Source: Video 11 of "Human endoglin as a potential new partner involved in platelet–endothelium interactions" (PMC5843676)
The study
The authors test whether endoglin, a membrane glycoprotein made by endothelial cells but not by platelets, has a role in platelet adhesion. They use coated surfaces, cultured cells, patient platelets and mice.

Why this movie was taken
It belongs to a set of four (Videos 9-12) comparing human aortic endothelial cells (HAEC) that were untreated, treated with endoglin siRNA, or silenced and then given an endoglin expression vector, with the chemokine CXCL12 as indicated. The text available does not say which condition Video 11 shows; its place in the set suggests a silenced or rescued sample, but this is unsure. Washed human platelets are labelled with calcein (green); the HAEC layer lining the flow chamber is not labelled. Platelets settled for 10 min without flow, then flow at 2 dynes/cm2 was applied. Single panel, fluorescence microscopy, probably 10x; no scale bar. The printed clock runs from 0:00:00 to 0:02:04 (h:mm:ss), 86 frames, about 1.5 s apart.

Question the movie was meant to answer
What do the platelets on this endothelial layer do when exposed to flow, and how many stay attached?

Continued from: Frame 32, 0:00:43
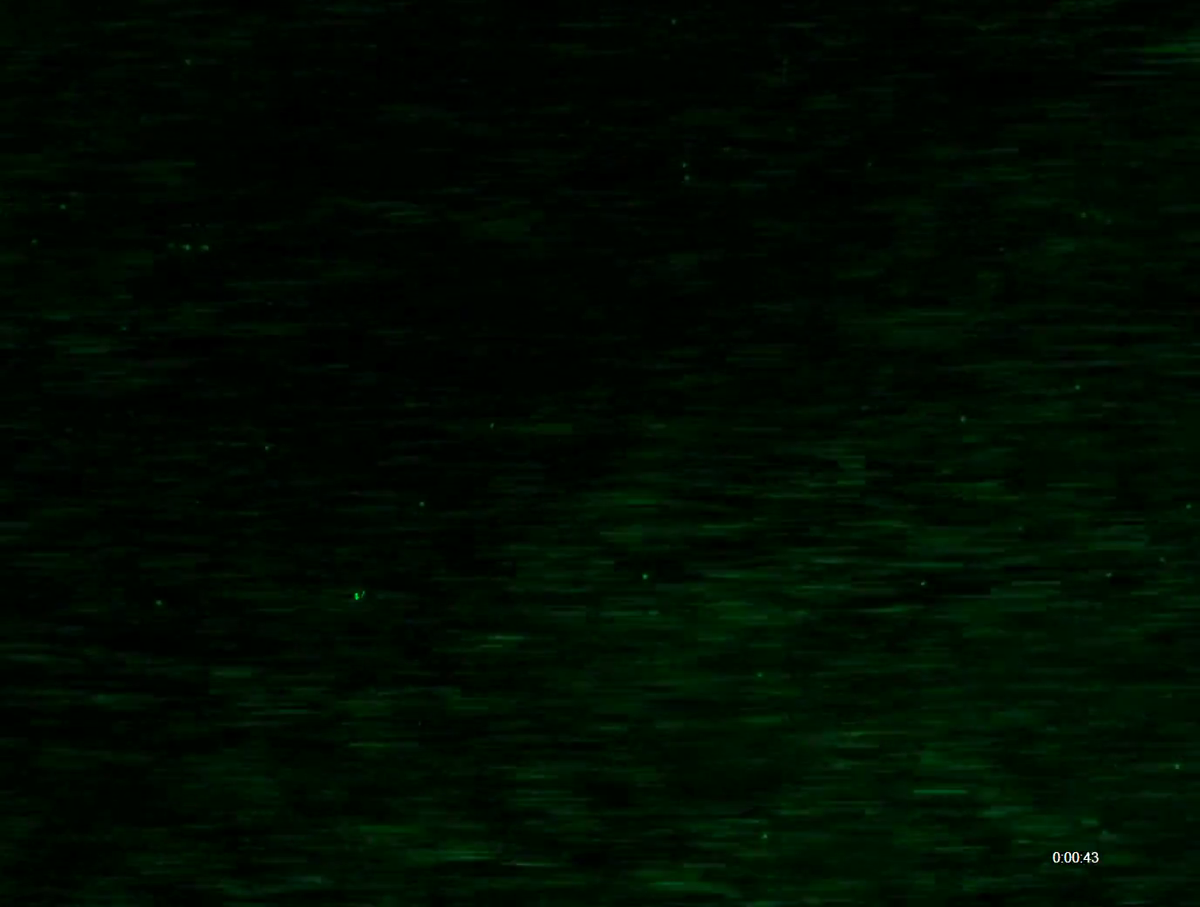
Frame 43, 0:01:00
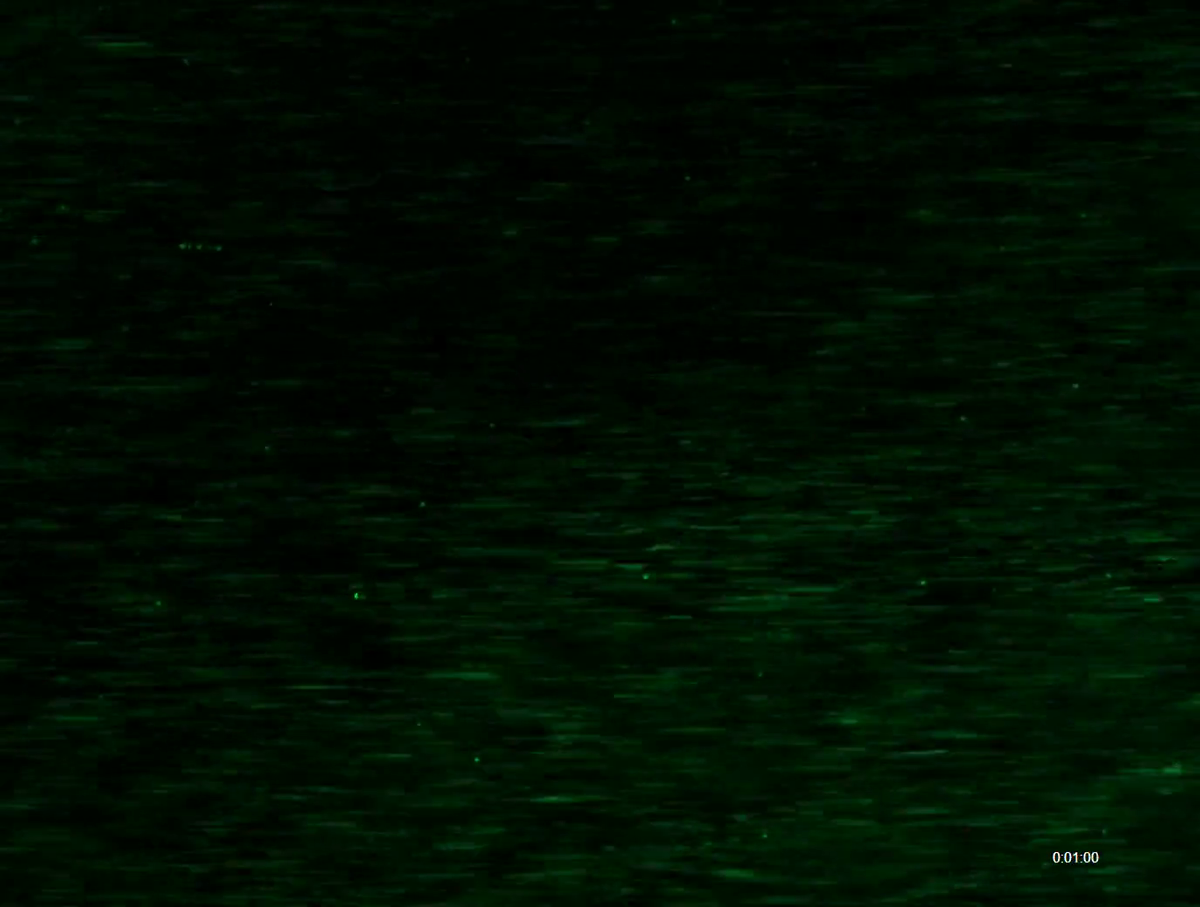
The endothelium appears to have kept a platelet caught under flow, and at a spot that had just failed to hold another. In the dense traffic a compact platelet shows at 0:00:46, slides about two widths along the flow axis by 0:00:48 and is gone at 0:00:49–0:00:51. A bright compact platelet then sits at the same place from 0:00:52 and barely moves to 0:01:00. Two catches at one sticky patch are therefore likelier than one platelet steadied by added bonds, though that patch's ligand is unknown.

The beaded row stops sliding and changes its members: a new upstream point is distinct from 0:00:52, and the foremost point is lost just after 0:00:55. About four closely spaced points remain, so its tether both gains and loses platelets.

Elsewhere, one of two closely neighbouring platelets disappears by 0:00:46 while its partner stays. The platelet caught at the field's edge slips at 0:00:45, holds, then slides away from 0:00:54 after about 40 seconds. The original cluster keeps dimming and its side member fades from about 0:00:49. Most scattered singles hold, so attachment changes by occasional gains and losses while most platelets still pass.

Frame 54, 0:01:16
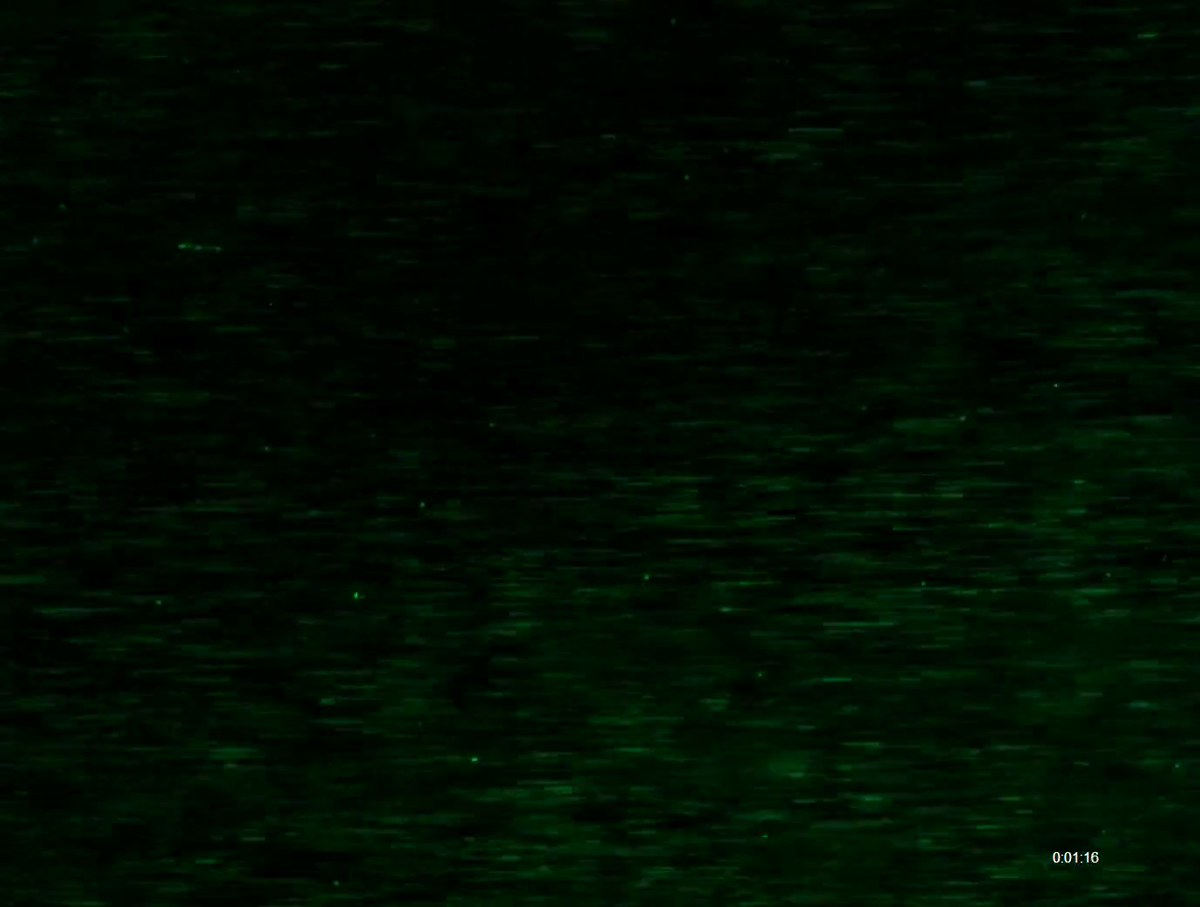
Attached platelets mostly hold for another 16 seconds, but one shows that an attachment can slide without letting go. Near the edge of the dense traffic, a platelet held since the start shifts about three of its own widths along the flow axis by 0:01:03, then stays almost still to 0:01:16, creeping only slightly at the end. Its neighbours do not shift with it. Probably the rear bonds broke while others held or re-formed, or a slack tether was pulled tight; release of one platelet and capture of another on the same line is also possible. The shift is in the same direction as the beaded row's earlier slip, which strengthens that as the downstream direction.

The beaded row keeps its place and length, now about a minute after it first appeared, though its points look more joined. Its anchorage is therefore durable, whether it is a tethered row or a drawn-out clump. The platelet caught at 0:00:52 also holds. The original cluster and the singles in the dense traffic persist. A compact point at 0:01:03 is gone by 0:01:06, and passing platelets still vastly outnumber held ones.

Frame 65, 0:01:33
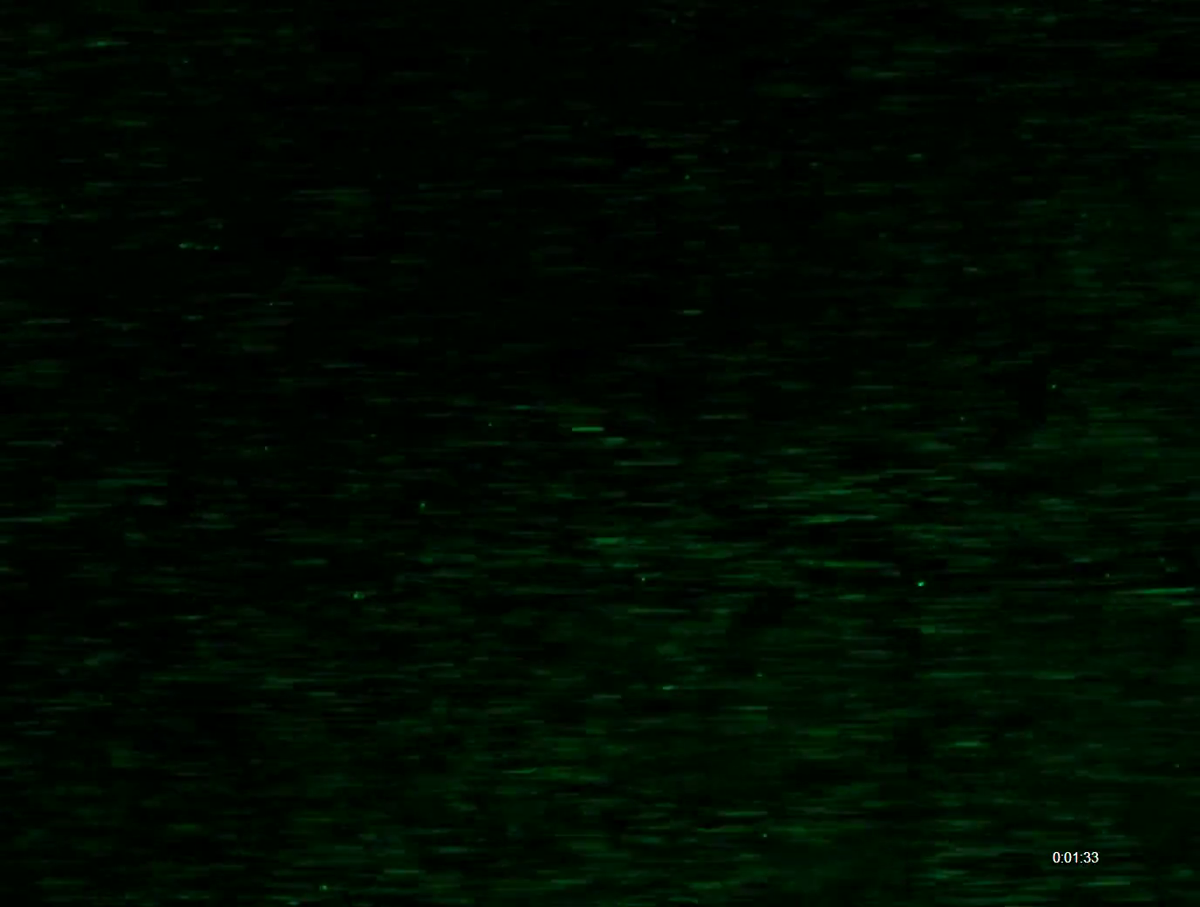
A held platelet has probably caught another from the flow, turning a single attachment into a very small aggregate. The faint point within the dense traffic nearly triples its calcein signal by 0:01:21, lengthens along the flow axis and stays almost in place to 0:01:33. Calcein already fills the cytoplasm, so one platelet should not brighten like this, and nearby held platelets do not. Activated αIIbβ3 could join two platelets through fibrinogen, although a brighter platelet or clump binding the endothelium at the same spot would look similar. Another new platelet, near the field's edge, slid downstream and has held since about 0:01:18.

Losses are as clear. A bright single held from the start disappears between 0:01:18 and 0:01:19 without sliding first, so even an attachment of over a minute can fail abruptly. The platelet caught at 0:00:52 creeps downstream by about two widths and lets go by 0:01:30, after about 36 seconds. The original cluster's bright core turns into a dimmer, smeared patch at 0:01:27, probably as a member tears free. The beaded row persists, though dimmer. Attachment thus turns over slowly while most platelets pass.

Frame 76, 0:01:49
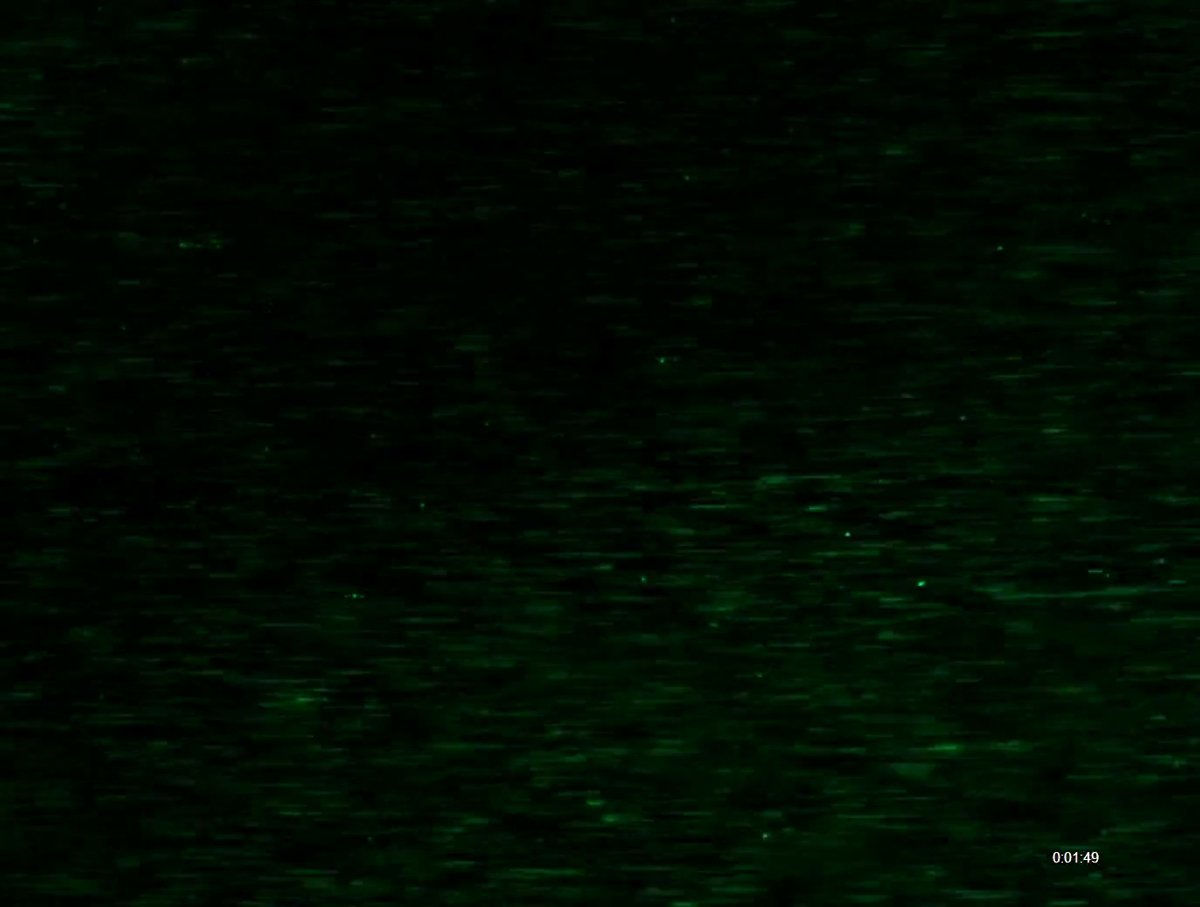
The endothelium catches more platelets from the flow while losing a few older ones. A sharp point absent from the middle of the field at 0:01:42 appears by 0:01:43, creeps less than about two of its own widths downstream, and is still there at 0:01:49. That fits early bonds at the rear breaking while others form, before integrins lock the platelet down, though no label shows which receptors act. Another compact platelet sits near one side of the field from 0:01:48, and one in the dense traffic appears only at 0:01:49; both must persist to count.

The brightened aggregate holds its place and grows little, so there is no sign of the self-amplifying recruitment that builds a thrombus. The original cluster, now dim, looks like a short flow-aligned row, drawn out by drag or joined by a new member. The beaded row has lasted about 90 seconds. The platelet that slid at 0:01:03 lets go after 0:01:46, so sliding did not end in a permanent hold, and the one that settled near the edge at 0:01:18 is lost by 0:01:42. Gains and losses stay few while most platelets pass.

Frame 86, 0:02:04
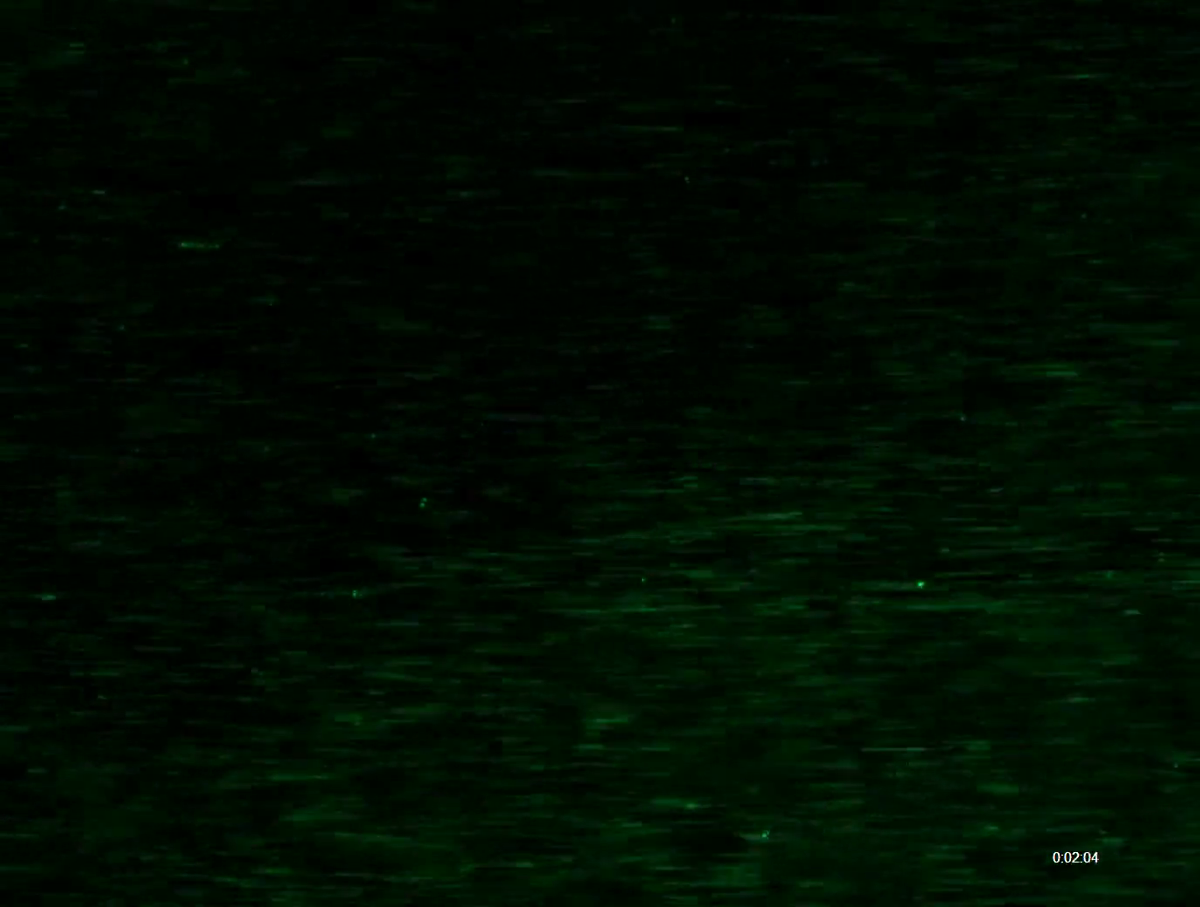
The endothelium has let go of its newest catches while most of the older attachments last to the end of the movie. The platelet that arrived at 0:01:43 in the middle of the field creeps downstream and is gone by 0:02:00, so its bonds probably failed before they were reinforced. The one present from 0:01:48 lasts only to 0:01:54, and the point then new in the dense traffic is gone by 0:01:51.

One long-held single, however, brightens at about 0:01:49–0:01:51 to more than twice its recent signal and stays so, probably because it too has caught a platelet. The first bright aggregate stays put and grows little. The beaded row, held about 105 seconds, now looks more like a continuous line. The original cluster that had spread along the flow is compact again, so a passing or briefly bound platelet may have made it look longer.

After two minutes about 25 platelets or tiny groups are still held. Roughly half of the 40 or so present in the first seconds remain, while streaking platelets still dominate. This layer therefore supports sparse, often reversible adhesion; linking that to endoglin needs the companion movies and their conditions.

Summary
Platelets stay on endothelium only if receptor bonds outlast the drag of flow. Here, a small attached population separates from a much larger mobile one. At 0:00:00 most calcein-filled platelets already streak along. Their streaks double in length within about 6 seconds, probably as flow builds, then change less. About 40 platelets or small clumps present in the first seconds probably bonded during settling, and about half of them remain to 0:02:04. One bright neighbour of the main cluster is lost by 0:00:06, and one single lets go abruptly at 0:01:19.

Capture from flow is rare and often reversible. A pair appears at 0:00:12–0:00:13 and is gone by 0:00:16; single platelets hold for about 40 seconds (from 0:00:15), 36 seconds (0:00:52–0:01:28) and 15 seconds (0:01:43–0:01:58). A flow-aligned row lasts from about 0:00:18 to the end. Two attached platelets brighten, at 0:01:21 and about 0:01:50, probably by catching others, but no thrombus grows. Integrins or GPIb could form these bonds; calcein identifies neither.

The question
Partly answered. Most platelets travel over the endothelium without arresting, while a small number stay attached. Points that keep their place number about 40 at 0:00:04–0:00:13, about 30 at 0:01:00 and about 25 at 0:02:04, so detachment modestly exceeds capture; fluctuating signal and calcein haze make these counts approximate. Comparing 0:00:04 with 0:02:04 shows the survivors; 0:00:12, followed to 0:00:16, shows a brief catch. The fraction resisting flow cannot be calculated, because the settled platelets were not counted before flow began. Counted the same way, the three companion movies end with more, roughly 40 to 150, but their platelet density and brightness differ and the text does not say which movie had which treatment. This movie alone therefore cannot show what endoglin or CXCL12 does.

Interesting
First, the row of platelets lasts about 105 seconds. It creeps downstream, slips as a unit by about two platelet widths at 0:00:40, loses its foremost member and gains one upstream, and ends as a nearly continuous line. A second row at the field's edge slides together and is swept off by 0:00:22, and companion Video 12 also contains beaded rows. Endothelial von Willebrand factor strings, which recruit platelets under similar low shear [PMC8652131], could tether them. The rows are clear, the string a guess. Label the factor, cut it with ADAMTS13 or block GPIb.

Second, attachments range from seconds to minutes, and platelets that move while held almost all shift the same way along the flow; one slides about three widths by 0:01:03, holds, and lets go only after 0:01:46. Bonds may break and re-form before integrins reinforce them. The range of durations and the sliding are well supported. Track single platelets at higher frame rate with GPIb or αIIbβ3 blocked.

Third, the platelets that brighten near 0:01:21 and 0:01:50 do not seed growing aggregates. Endothelial CD39, nitric oxide or prostacyclin may restrain recruitment, or washed platelets may lack fibrinogen. Confidence is low, with two examples. Inhibit each pathway separately, add fibrinogen, and mix platelets carrying two dyes.

